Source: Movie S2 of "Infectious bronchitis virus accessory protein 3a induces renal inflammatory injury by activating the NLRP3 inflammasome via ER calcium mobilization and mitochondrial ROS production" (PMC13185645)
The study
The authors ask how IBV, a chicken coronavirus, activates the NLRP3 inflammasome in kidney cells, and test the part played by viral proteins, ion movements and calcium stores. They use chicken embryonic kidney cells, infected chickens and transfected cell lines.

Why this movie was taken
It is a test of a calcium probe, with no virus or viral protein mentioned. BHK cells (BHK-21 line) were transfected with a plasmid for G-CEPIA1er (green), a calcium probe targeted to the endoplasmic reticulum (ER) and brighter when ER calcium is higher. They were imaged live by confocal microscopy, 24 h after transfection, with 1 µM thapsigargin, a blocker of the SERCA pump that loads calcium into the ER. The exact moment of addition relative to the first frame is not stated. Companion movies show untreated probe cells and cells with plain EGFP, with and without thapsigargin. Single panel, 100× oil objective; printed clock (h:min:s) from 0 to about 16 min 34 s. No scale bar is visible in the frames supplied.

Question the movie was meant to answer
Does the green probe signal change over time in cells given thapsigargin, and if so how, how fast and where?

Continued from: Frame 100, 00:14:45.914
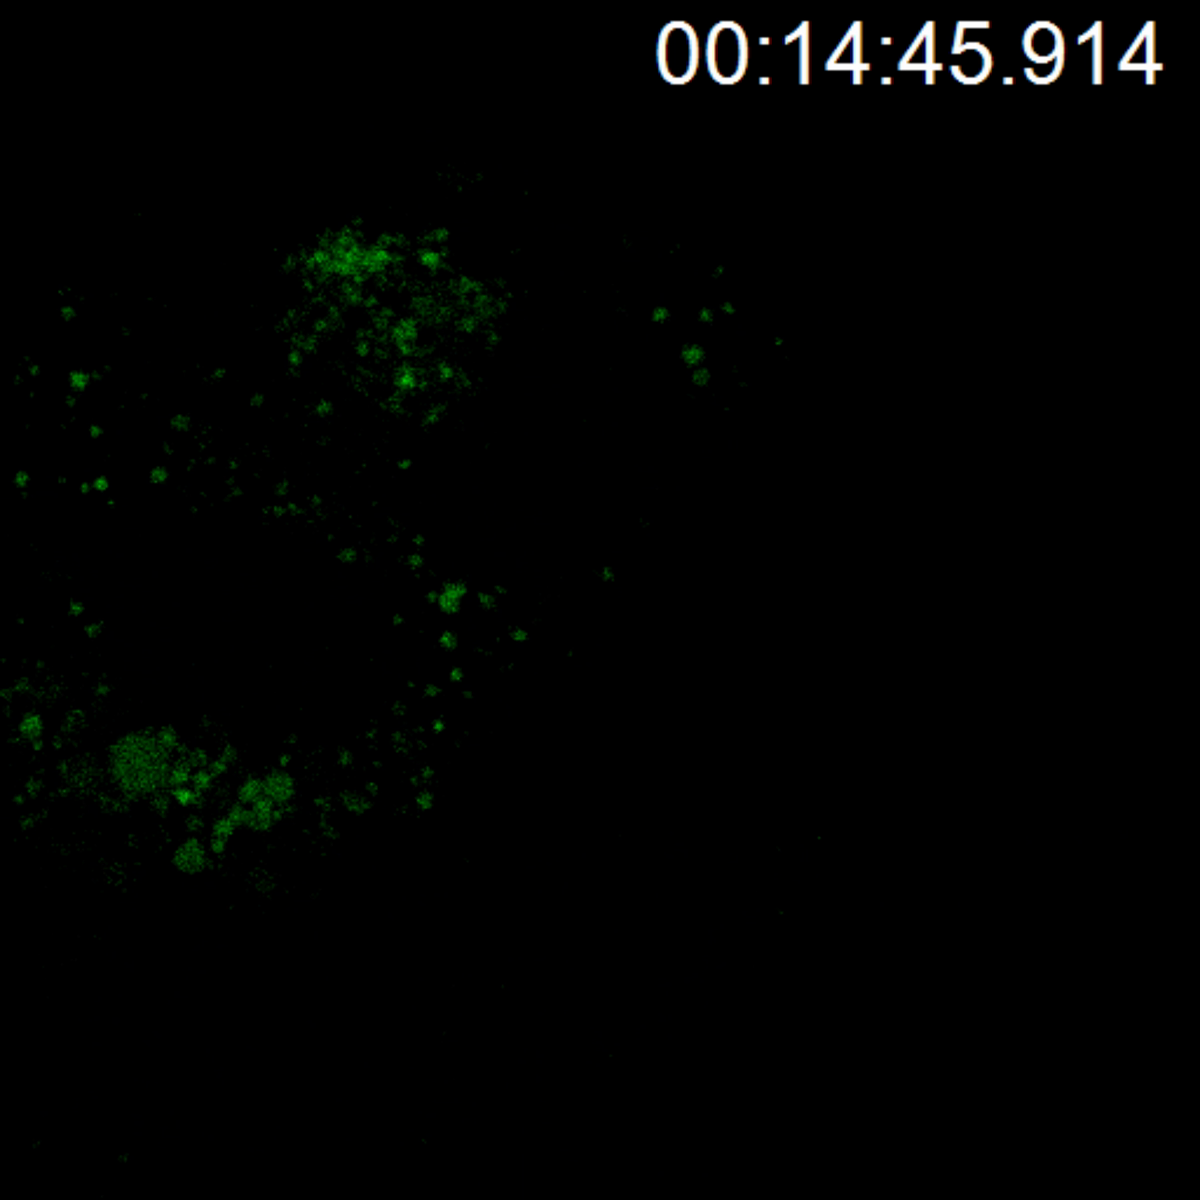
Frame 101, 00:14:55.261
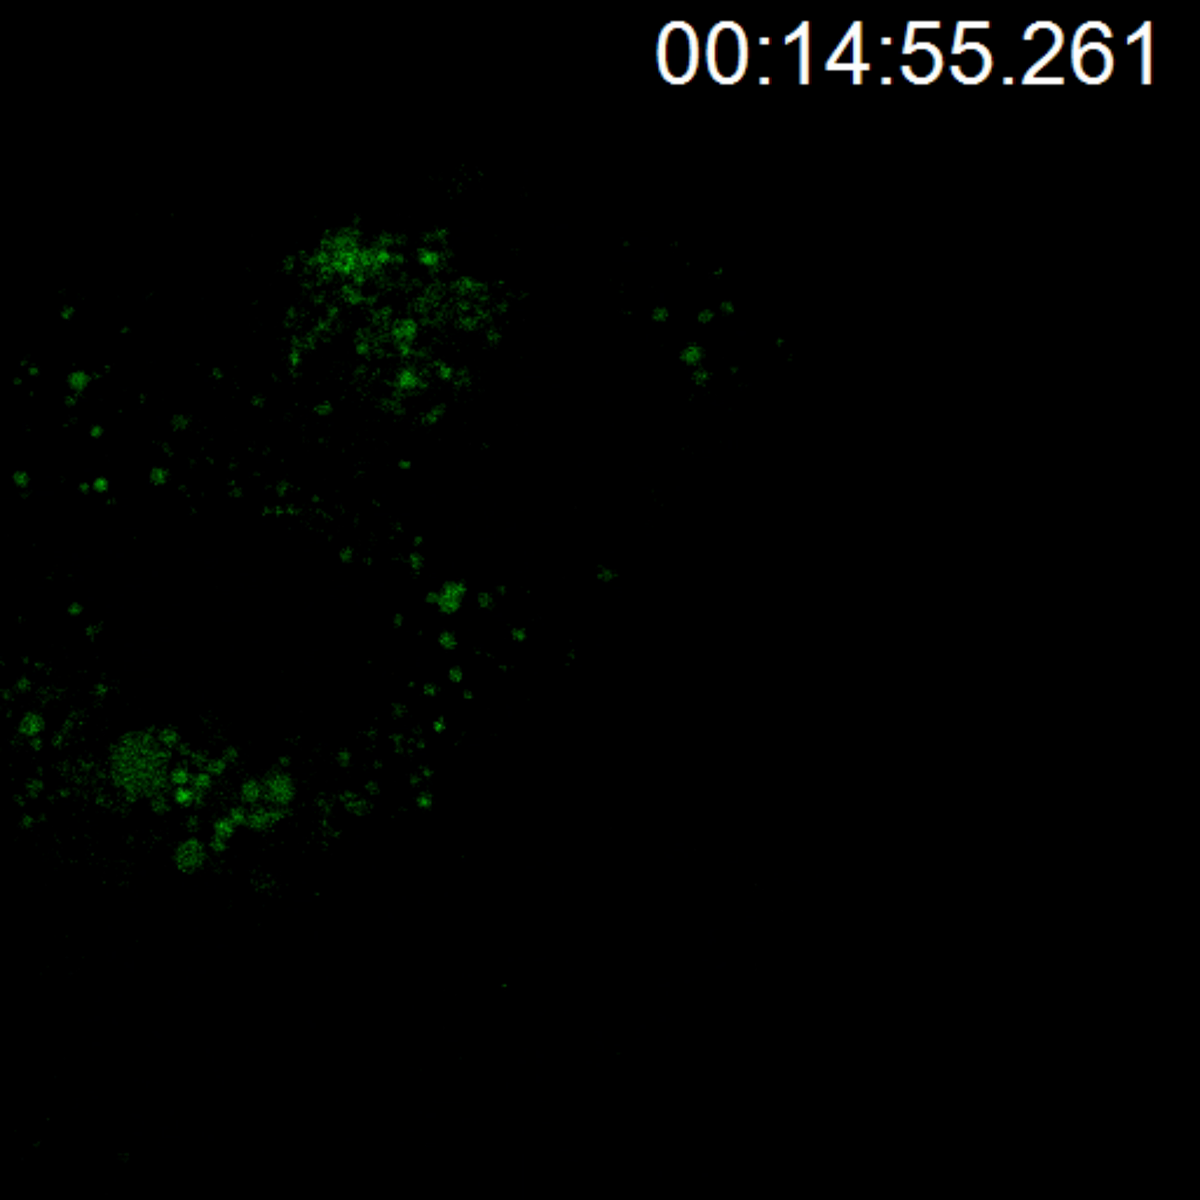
The ER does not visibly change over these nine seconds. The middle cell's largest vesicle keeps its width and grainy signal, the small beads around its nucleus hold their places, and the top cell's perinuclear ER is as sparse as before. No compartment fails abruptly here, so the rapid losses seen earlier look like separate events in individual vesicles, on top of a decline too slow to register over seconds. The steady bead positions also suggest that these remnants move little.

What keeps the beads lit is uncertain. They may be sealed vesicles retaining some calcium, but calcium-free G-CEPIA1er still glows weakly, so probe packed into a drained vesicle could look the same. Dimness cannot be read directly as emptiness either: in calibrations elsewhere the probe dims only about fivefold when emptied, so ER that has nearly vanished has probably also lost signal through bleaching, probe loss or focus.

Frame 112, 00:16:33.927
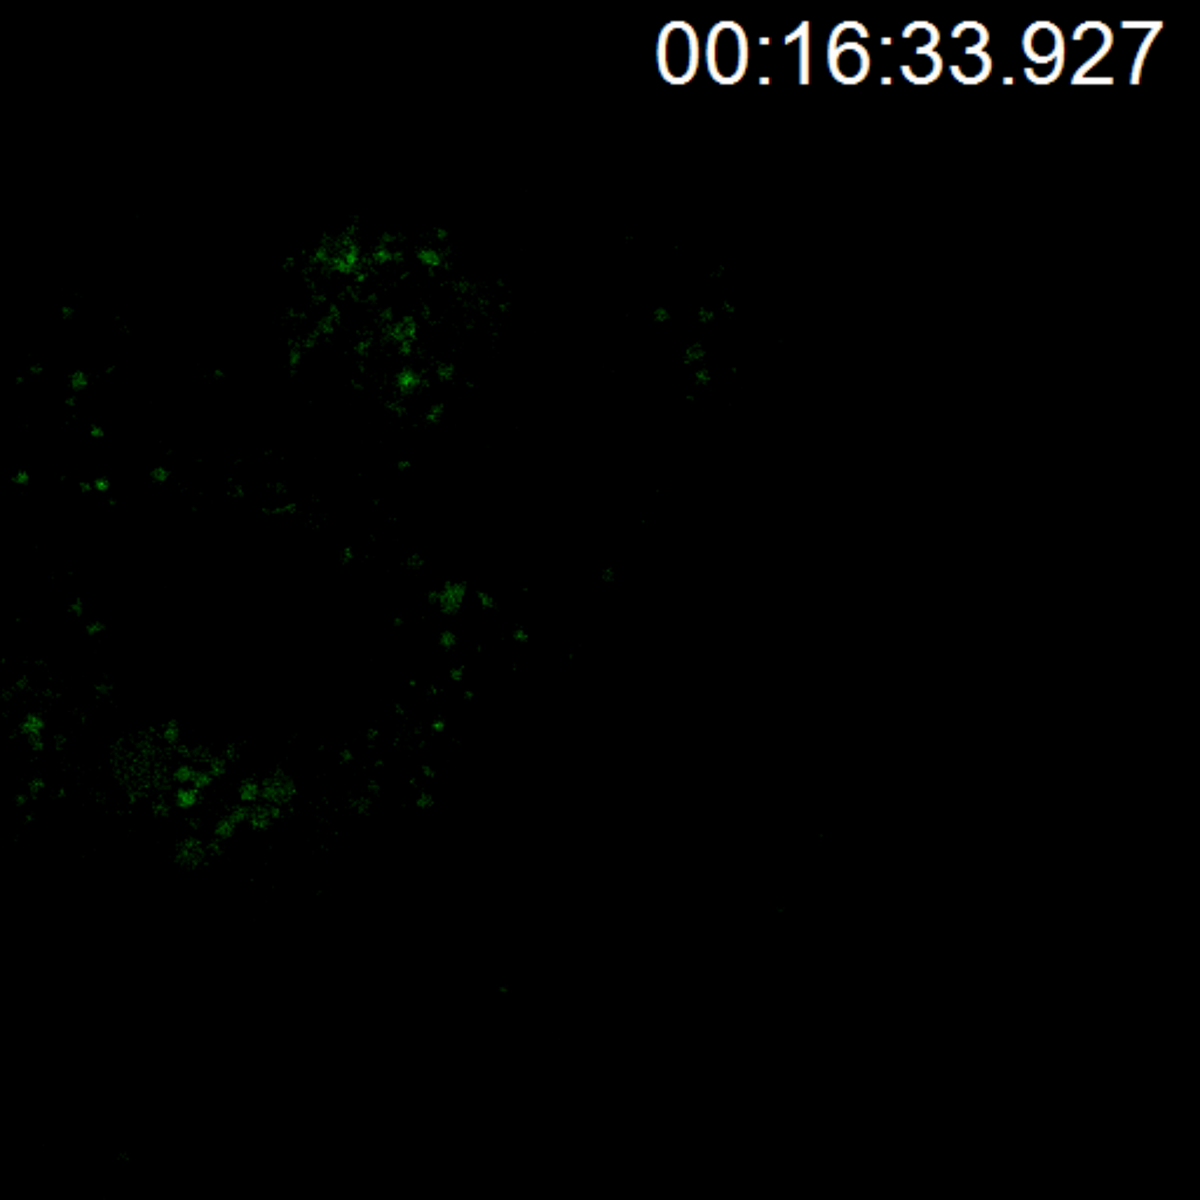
The remaining ER compartments dim together, with the large vesicles losing most. Over about 100 s, the middle cell's largest vesicle loses about four fifths of its signal, fading steadily from a filled, grainy disc to sparse specks at nearly constant width, so leak or bleaching fits better than bursting or dilution. The small bead that outlasted its neighbouring sphere disappears by about 15 min 15 s, completing that pair's loss. The top cell's perinuclear ER loses more than half its remaining signal.

Most beads stay in place but fall to about half their brightness in both cells. A shared, gradual fall in fixed positions is what bleaching would give, though slow leak or focus drift could contribute.

Overall, the probe falls within seconds to a minute, first in diffuse ER, then slowly as the ER breaks into vesicles. That fits store emptying after SERCA block. Untreated probe cells in the companion movie also fade, their dim cells by about a fifth to a third in the first 45 s and most of their signal by the end, but their bright ER stays bright and continuous. Bleaching may thus explain much of the late fading, but not the whole early fall or the vesiculation.

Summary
ER calcium depends on SERCA pumping calcium in against a continuous leak. Blocking SERCA with thapsigargin should leave the leak unopposed, drain the store and dim lumenal G-CEPIA1er. At clock zero, the probe brightly marks perinuclear ER and nuclear rims, although the outer ER is already beaded, unlike the smooth rims in the untreated movie; the drug may already be acting. The middle cell's ER dims within 18 s, the lowest cell's by 45 s, and the top cell's core leaves saturation from about 18 s and is grainy by 1 min 38 s. The middle and lowest cells then partly regain signal, by roughly a quarter to a half from their minima, before a much slower decline.

Meanwhile, round bodies appear in the middle cell from about 26 s, and several enlarge until about 6 min, suggesting that ER breaks into vesicles that swell. These then lose signal separately: the top cell's rim sphere fails abruptly around 9 min 15–42 s, whereas the middle cell's large spheres fade gradually. The lowest and lone cells become almost undetectable. By 16 min 34 s, only dim beads and sparse ER remain in the top and middle cells. Calcium loss probably drives much of the early decline; bleaching and focus drift contribute, especially later.

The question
Yes, the probe signal falls strongly. Loss begins within seconds, halves the whole-field signal in about 1 min 40 s, then continues to under 1% at 16 min 34 s. Diffuse perinuclear ER and nuclear rims dim early, while round bodies stay bright longer; comparing 0 s, 18 s, 1 min 38 s, 7 min 55 s and the last frame shows this.

The companion movies show that this fall is larger than in the controls. Untreated probe cells keep about 63% of their field signal at a similar time, and both EGFP movies keep more than three quarters. Areas of intermediate starting brightness keep 41% at 45 s here but 83% untreated. Bleaching is not negligible, however: dim untreated cells lose about 30% by 45 s and 75–95% by the end.

The movie therefore clearly shows a decrease, but only partly gives its rate and place, because saturation hides early loss and ER changes shape. Calcium loss after thapsigargin is the likeliest cause of the excess early fall, but one field per condition, an unknown addition time and settings not known to match leave its size unproven. In HEK cells, depletion after thapsigargin has a time constant near 165 s (PMC10083721), slower than the first drop here.

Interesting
First, ER appears to vesiculate and swell. I am confident that round bodies form and several widen. The untreated ER keeps continuous rims for 17 min, so probe expression alone is an unlikely cause, as is light if settings matched. Thapsigargin at 200 nM did not fragment neuronal ER (PMC2668765), whereas 2 µM for 10 min enlarged the perinuclear space in a leukaemia line (PMC12238333). A calcium-insensitive ER marker, imaged with and without thapsigargin at several doses and light levels, would test this.

Second, neighbouring bodies lose signal at different times, suggesting sealed lumens with different calcium or probe content. I am moderately sure, as narrow necks or focus could mimic this. Bleaching one body repeatedly while watching its neighbours would test continuity; z-stacks and electron microscopy would show connections.

Third, the rim sphere collapses within about a minute while nearby beads persist, although one irregular body beside it fades as well. Rupture, reconnection with drained ER or leaving focus could explain it, so confidence in rupture is low. Fast z-stacks with a red ER membrane marker, a calcium-insensitive lumenal marker and a far-red cytosolic calcium dye could reveal lumen spilling or reconnecting, and any local calcium rise.

